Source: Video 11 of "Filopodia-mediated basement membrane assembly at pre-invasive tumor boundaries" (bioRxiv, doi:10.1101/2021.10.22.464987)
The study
The authors ask what the filopodia-inducing motor protein MYO10 does in early, pre-invasive breast cancer (ductal carcinoma in situ, DCIS). They compare human MCF10DCIS.com breast cancer cells carrying a control shRNA (shCTRL) or MYO10 shRNA, in culture and as tumours in immunodeficient mice.

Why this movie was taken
It is the shCTRL half of a pair; the other movie shows a shMYO10 tumour. A tumour was dissected 25 days after injection, embedded in collagen I gel and imaged live outside the animal on a spinning-disk confocal (40x objective), starting less than 1 h after dissection. The tumour cells express lifeact-mRFP, which marks F-actin; the single channel is shown in grey. It is one panel, a 3D reconstruction in a gridded box with axes in µm (labels every 40 µm in the opening view). The viewpoint and zoom differ between the first and last frames, so apparent movement may come from the virtual camera. No clock is visible and the frame interval is not stated.

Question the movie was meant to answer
What do control tumour cells look like and do at the border of the tumour?

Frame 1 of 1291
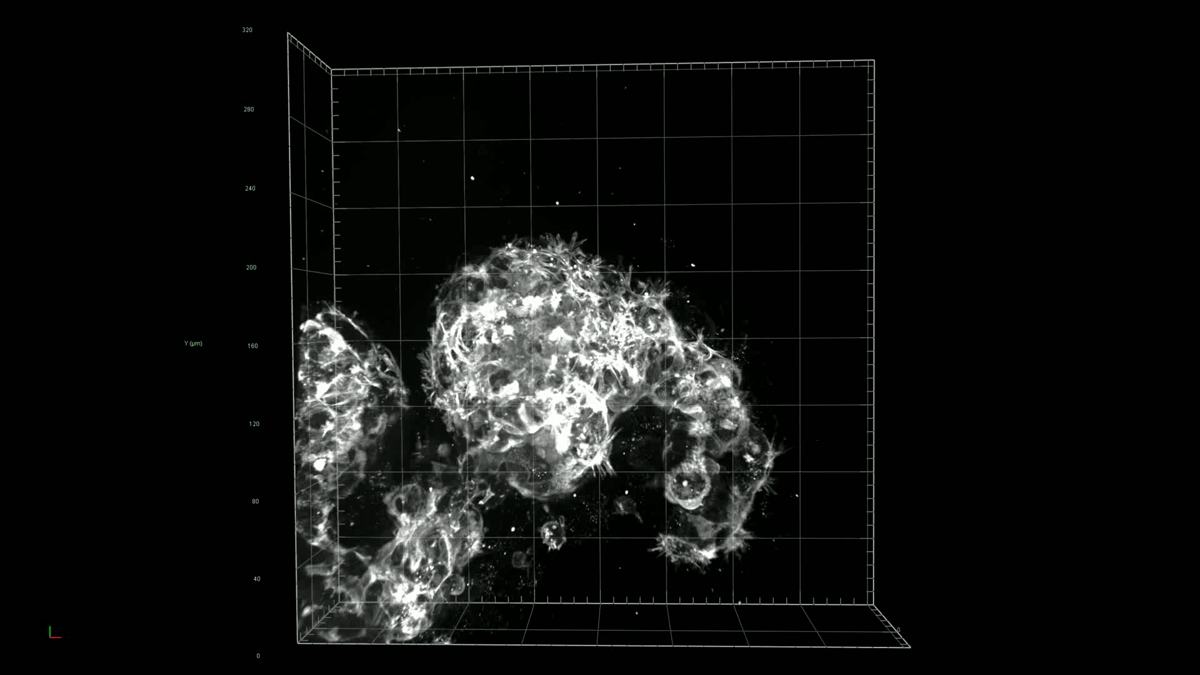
These MCF10DCIS.com cells form a xenograft that models carcinoma still held inside its duct, where tumour cells pack together and meet a basement membrane and stroma at their border. Lifeact-mRFP reports F-actin in the tumour cells only, so the matrix, the collagen gel and the mouse stromal cells are present but unseen. Border cells push out filopodia, thin bundles of parallel actin filaments; in other cells, MYO10 walks to the tips, tethers integrins there and helps activate them (PMC8456781), and promotes filopodium formation, letting cells probe and bind matrix. With MYO10 intact, this tumour gives the baseline for the knockdown.

The tissue already has an active, actin-rich edge. A compact cell cluster roughly 130 µm across carries dense cortical actin and many bundles, and spikes several micrometres long bristle from its outer surface. An arm of cells curves away from it, still attached, with tufts of spikes along its outer side and at its end. Other clusters lie nearby, and a few small rounded cells sit apart, perhaps shed or torn loose by dissection. The spikes are probably filopodia, but one still frame cannot separate growing protrusions from retraction fibres, nor show whether the arm is migrating outward or was simply shaped by cutting.

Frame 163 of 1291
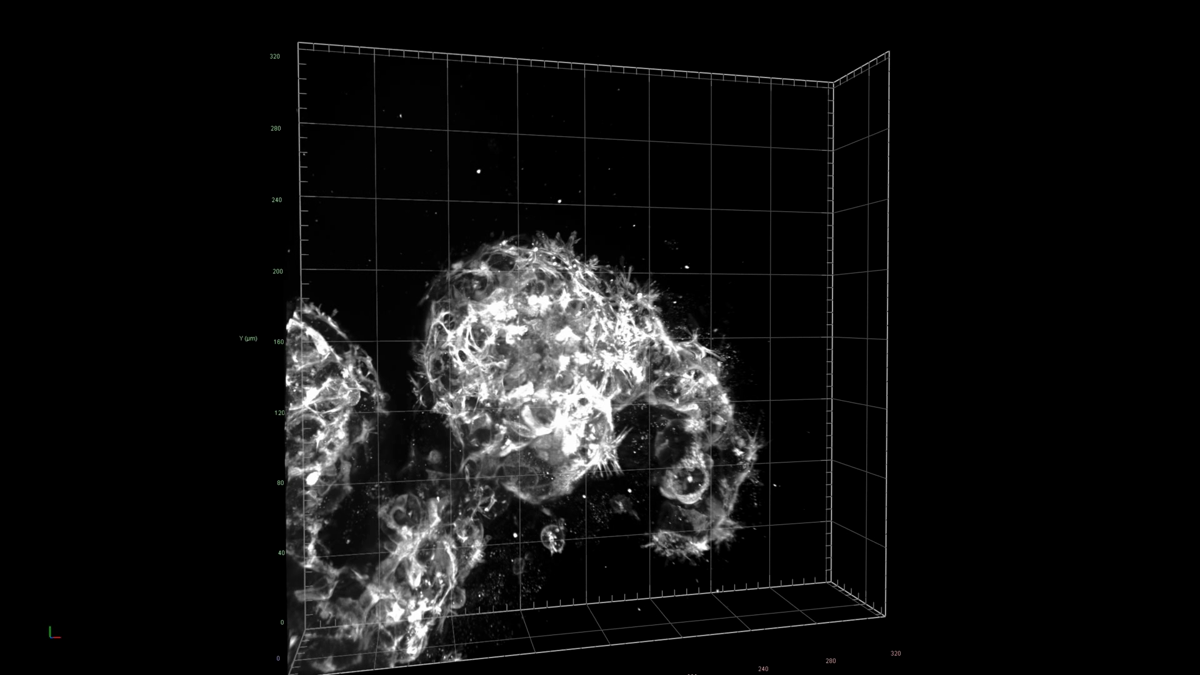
The tumour cells did not visibly move or remodel. The virtual camera swings one way, returns to the opening view and swings the other, and in the matching view the same spikes and cell outlines reappear, so this is probably one time point seen from several angles. It cannot yet tell us whether the spikes are growing or retracting.

The turn does show how the border is built. The cluster is a rounded, three-dimensional mass whose actin spikes stand out from several faces, including a stiff-looking tuft beside the hollow of the arm that comes into clear profile. Many border cells therefore seem to support parallel actin bundles, as expected where MYO10 is intact, although MYO10 itself is not imaged. Cortical actin outlines individual cells around dark interiors. The neighbouring cluster keeps a gap whose apparent width changes with angle; unlabelled matrix or stroma may fill it, but cutting could also have opened it.

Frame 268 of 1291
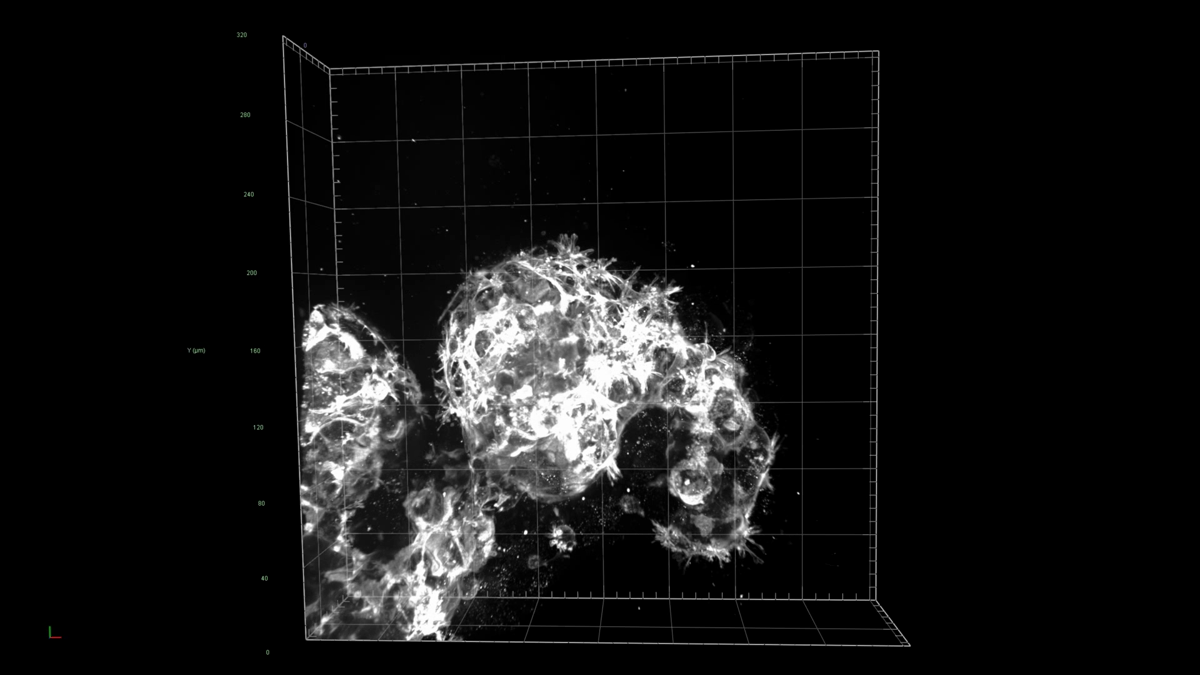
The border cells are now remodelling their actin. The virtual camera settles during this interval, and the structures then change in steps while the box stays still, so time is advancing. The stiff tuft beside the arm's hollow shrinks to a few short spikes, while spikes on the cluster's crown and on its flank facing the neighbouring cluster stand out more. Such turnover fits filopodia, in which actin assembles at the tip and flows rearward, so a spike lasts only while growth or adhesion sustains it. This weakens the idea that the spikes are all passive retraction fibres, though single spikes cannot be followed from base to tip here.

A detached rounded cell, which already carries a few blunt knobs of actin, gathers more and brighter ones, mostly on one side, so protruding does not require neighbours.

The tissue does not shift as one block. The main cluster and its neighbour move about 5 µm toward the arm, while the arm and loose specks beyond the crown barely move. Plain stage drift would carry everything equally, so the tissue or its gel is probably deforming, though rolling in depth could contribute. The general brightening could be a focus or display change, so it is not evidence of more F-actin. The arm stays attached, and no cells visibly leave.

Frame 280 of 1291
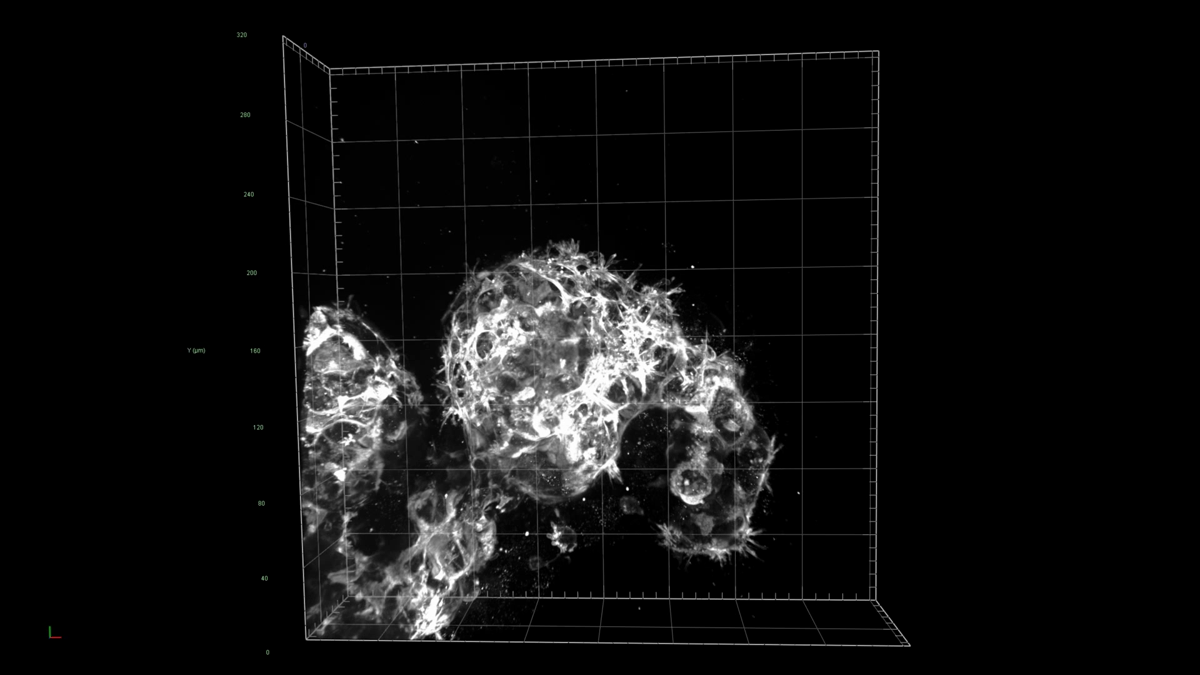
The border cells keep rebuilding their protrusions while the tumour mass holds its shape. Nothing changes for most of this interval, then many spikes change at once, so the movie probably holds each recorded time point and then steps to the next. Rates therefore cannot be read from it.

Across that step, the remaining tuft at the arm's hollow narrows to a short point, the crown's tallest spikes give way to a lower, broader fringe, and a long thin spike along the flank facing the neighbouring cluster fades. The detached cell redistributes its protrusions: spikes gather on one side, one reaching well out, while the opposite side becomes a smoother ring. Such local gain and loss fits filopodial turnover, and the cell may be polarising, though it does not clearly travel.

F-actin signal drops across all clusters together, which points to imaging or display rather than actin loss. The thick bundles and cell outlines within the mass persist, so cell positions look more stable than the spikes.

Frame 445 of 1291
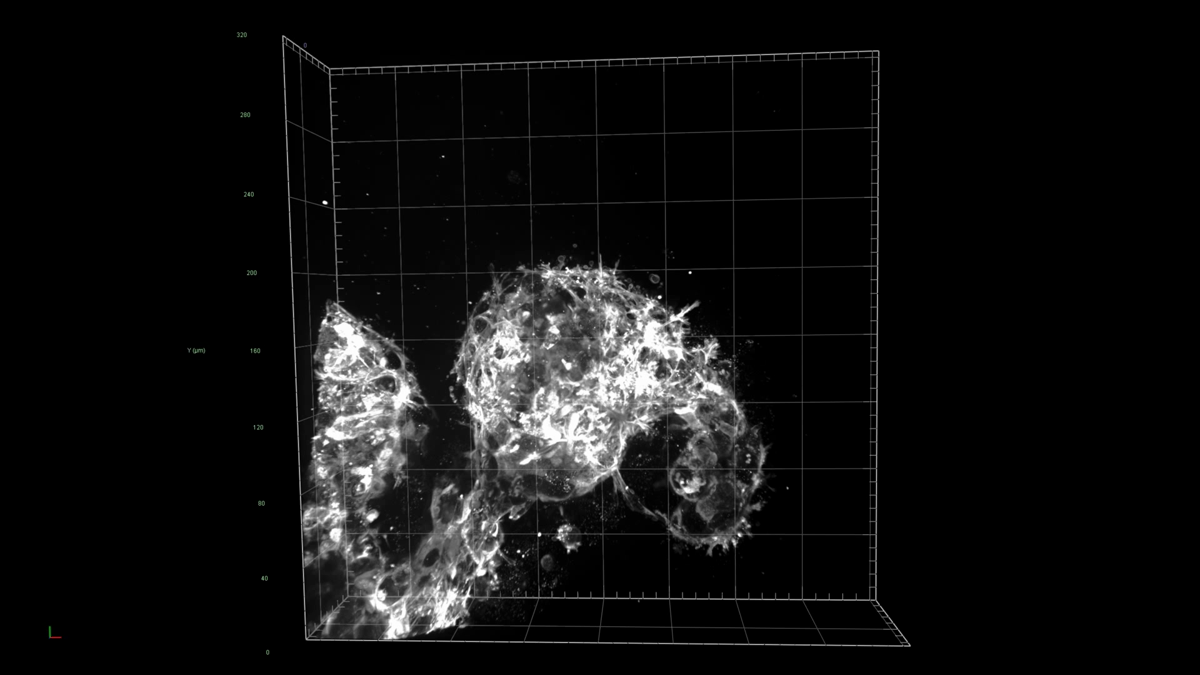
The border cells have joined two parts of the tumour edge: a thin actin-rich strand now spans the mouth of the hollow, from the cluster's former tuft to the arm's end. The bridge is built through a small free body. A dim, rounded, actin-rimmed body about 10 µm wide, probably a cell or large fragment, already lay in the opening. Spikes from the arm's end fan out toward it and touch it first; a spike from the cluster then reaches its other side, and the body is drawn into a spindle within a strand that persists to the end of the interval. Filopodia probably gripped this body, or matrix around it, and were stabilised by adhesion, and the stretching suggests tension. Overlap in depth remains possible.

The cells below the cluster also look more stretched, and strands running up to its flank are thicker, which could mean tension or alignment along unseen fibres. The crown and arm's end lose long spikes and look smoother, though a stout spike projects from the shoulder. The cluster's far flank and the arm's outer side move toward each other by about 9 and 6 µm, which fits contraction better than drift. Small actin-ringed bodies appear off the crown, perhaps blebs or shed fragments. No cell clearly leaves the mass.

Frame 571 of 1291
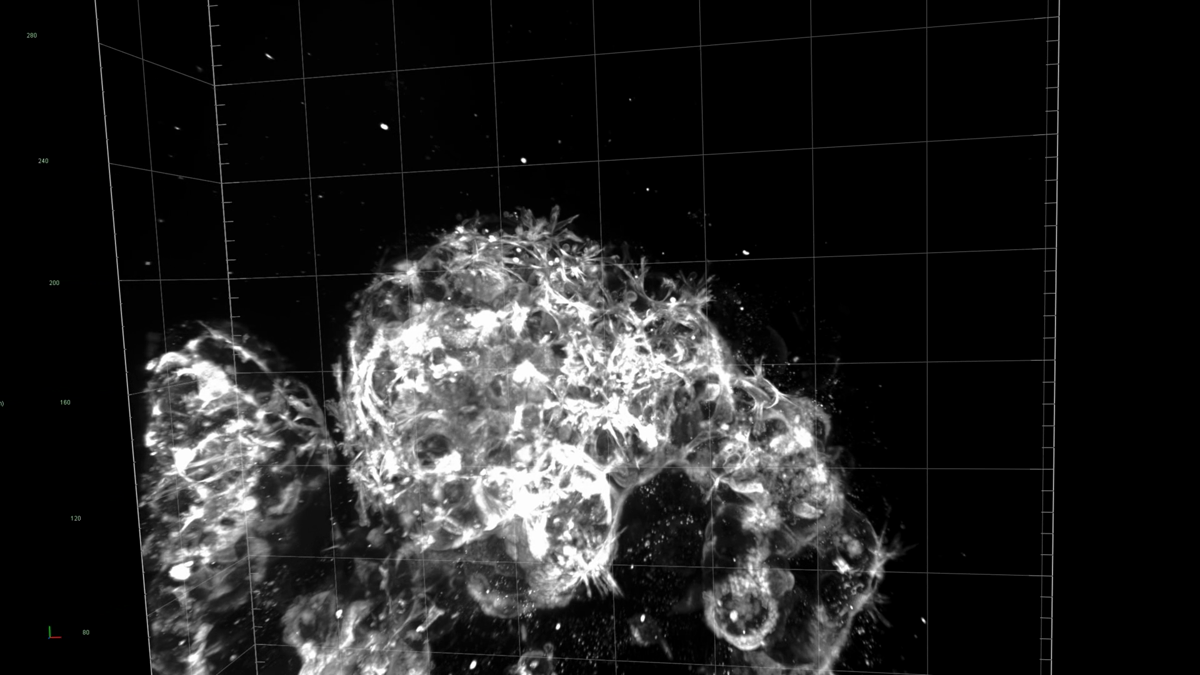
The border cells first extend the stout shoulder spike well clear of the mass: over five recorded steps it lengthens to roughly 30 µm and forks, while the strand across the hollow persists. So long and thick a process is probably a cell extension holding several actin bundles rather than one filopodium.

Then the recorded states run rapidly backward, before the zoom begins. The shoulder process shrinks away, the strand comes apart and the opening tuft and arm-end spikes return, in the reverse of the order in which they changed, until the opening state is restored. The lost strand therefore should not be read as a rupture, nor the narrowed gap to the neighbouring cluster as cells meeting.

The closer view shows two actin arrangements at the border. Short spikes stand outward at the crown, shoulder and tuft, as expected of filopodia, whereas long curved bundles run along the flank facing the neighbouring cluster. Those bundles are probably contractile cables or the edges of flattened cells, which could help hold the mass compact. The hollow's smooth, concave edge also hints at tension. Rounded, actin-ringed cells sit within the arm, and none visibly leaves.

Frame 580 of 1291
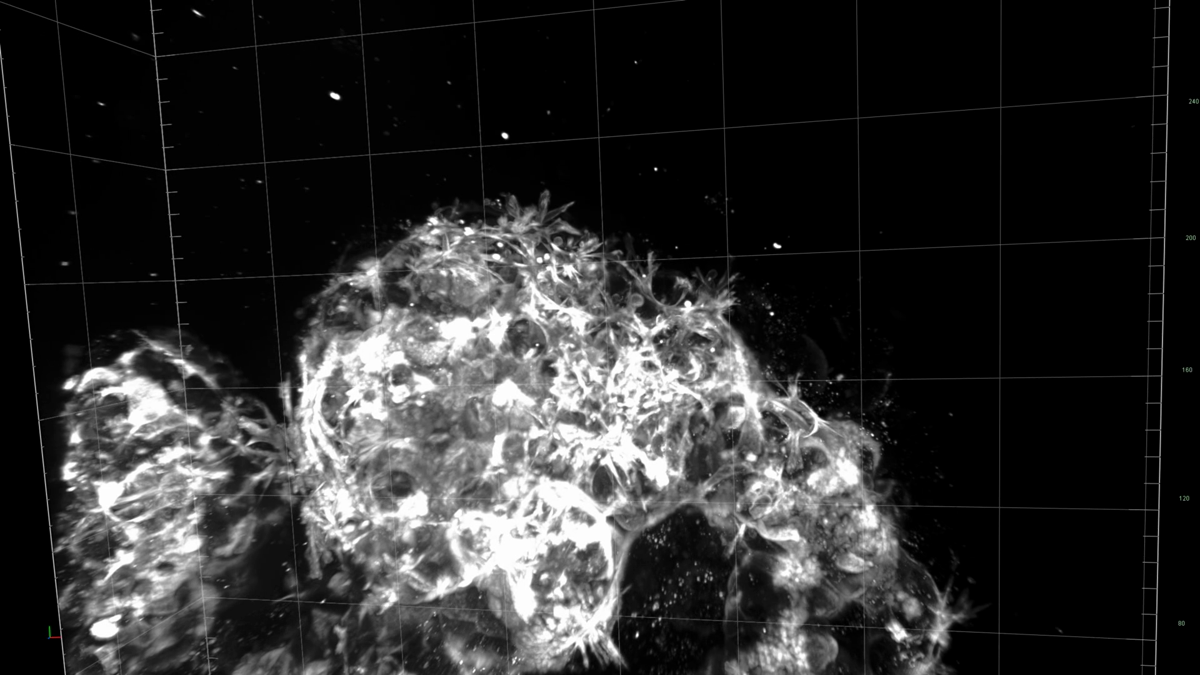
The tumour cells did not visibly remodel: the same crown spikes, opening tuft and flank bundles persist as the virtual camera zooms in and turns, so this is probably still one time point.

The closer view adds detail where the two clusters face each other. The neighbouring cluster extends a fan of thin actin strands, with dark spaces between them, that narrows toward the main cluster's flank. There the main cluster's bundles run mostly along its surface rather than outward, unlike the spikes on its crown. The fan is probably made of stretched cell edges or protrusions gripping unseen matrix or the opposing cells, and the flank bundles could bear tension around the mass. The fan's contact may only be overlap in projection, because the gap changes with viewing angle. Straight parallel bundles within the neighbouring cluster resemble stress fibres, suggesting that its cells are also pulling on something.

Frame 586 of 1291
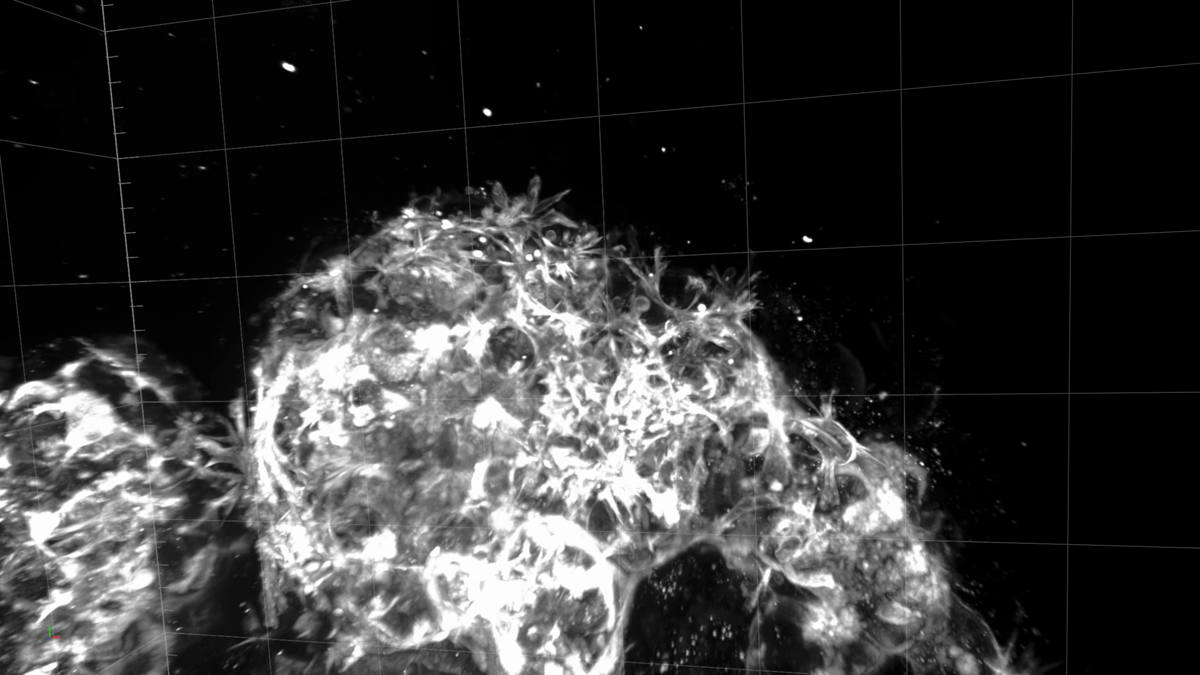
The tumour cells did not visibly remodel. The crown spikes, the fan between the clusters and the hollow's smooth edge all keep their form as the virtual camera zooms in, so this still looks like one time point, and the growing size is not tissue spreading.

The closer view suggests that border protrusions are not confined to the silhouette. Across the face of the main cluster between crown and arm, cells carry a dense tangle of short, bright actin bundles, probably filopodia or small ruffles seen partly end-on, though cell-cell junctions and cortex overlapping in projection could add to it. Toward the flank facing the neighbouring cluster, actin instead outlines broader, smoother cells, so protrusive activity seems to vary from cell to cell around the border.

Actin-positive specks are scattered outside the shoulder and arm and within the hollow. They may be membrane fragments left by retracting protrusions, shed vesicles or dissection debris; a still view cannot tell which.

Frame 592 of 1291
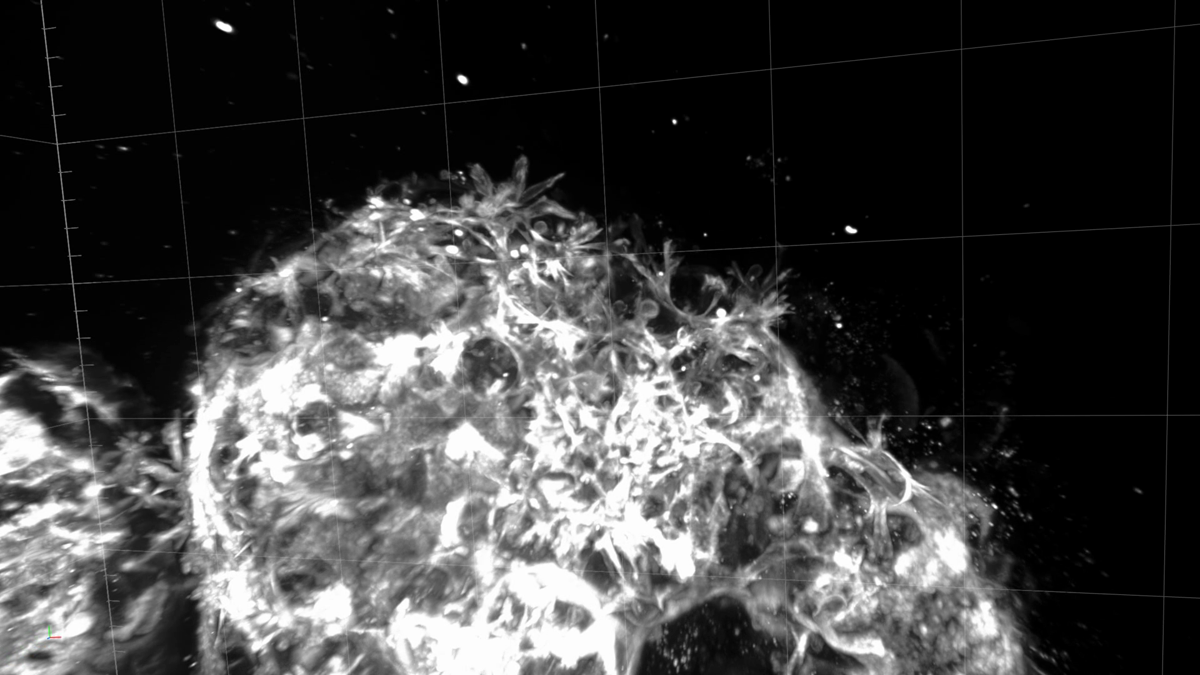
The tumour cells did not visibly remodel: the crown spikes, the shoulder tuft and the hollow's edge keep their form as the virtual camera moves closer, so this still looks like one time point and says nothing new about protrusion turnover.

The closer view refines the earlier "fan" between the clusters. Rather than one sheet of stretched cell edge, it looks like several short, tapering actin spikes splaying from a few spots, some reaching the main cluster's flank. That favours clustered protrusions from cells at the facing edge, probably gripping unseen matrix or the opposing cells, although overlap in depth could still create the apparent contact.

The crown's spikes look blade-like, wider at mid-length than a single filopodium would be expected to be. Each may be several bundled filopodia or a narrow fold of membrane, though blur and bright display also widen them. Not every spike here should therefore be counted as one filopodium.

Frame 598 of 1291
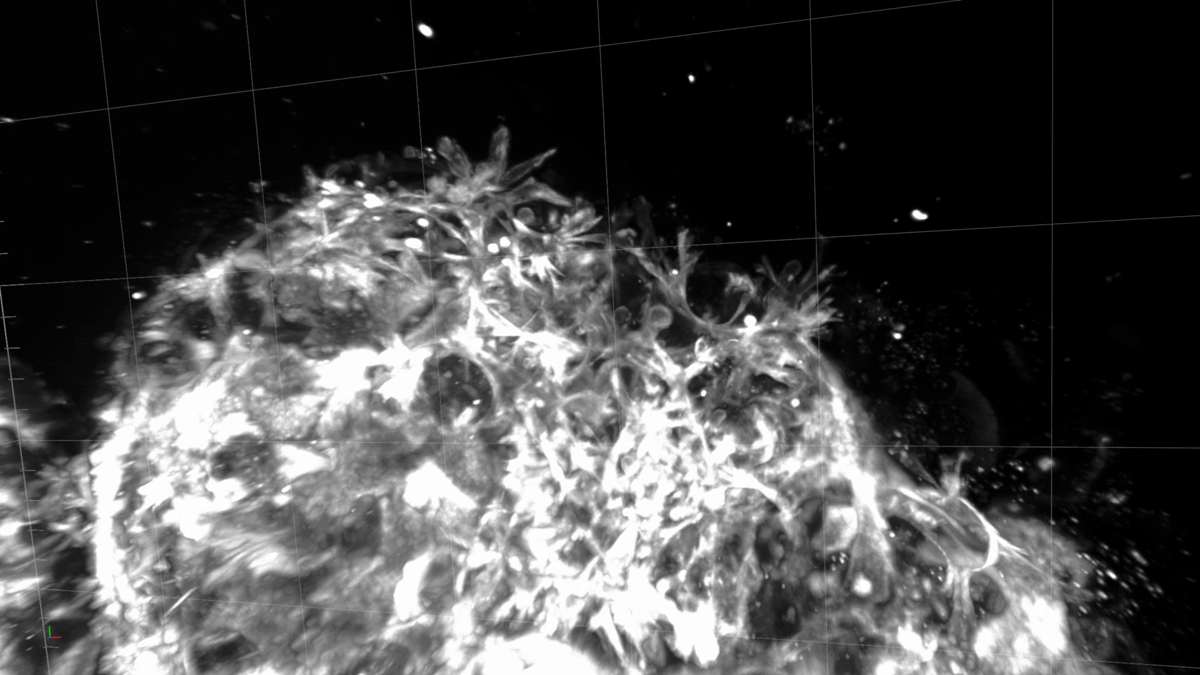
The tumour cells did not visibly remodel. The crown blades, shoulder tuft and flank bundles keep their form as the virtual camera moves in, so this is probably still the same time point.

The closer view qualifies the earlier reading of the flank facing the neighbouring cluster as smooth cables. The band there is thick and its outer edge is finely serrated, so its cells probably combine actin running along the surface with very short outward protrusions, although saturated display hides how the two connect. Just inside it, a cell or group of cells carries wavy, parallel actin bundles that resemble stress fibres, which would fit contractile cells pulling along the border; surface folds could look similar.

Between crown and shoulder, small round bodies with actin rims sit among the spikes. These may be blebs, since in other cells a cortex reassembles under the bleb membrane before it retracts, but curled protrusions seen end-on are also possible.

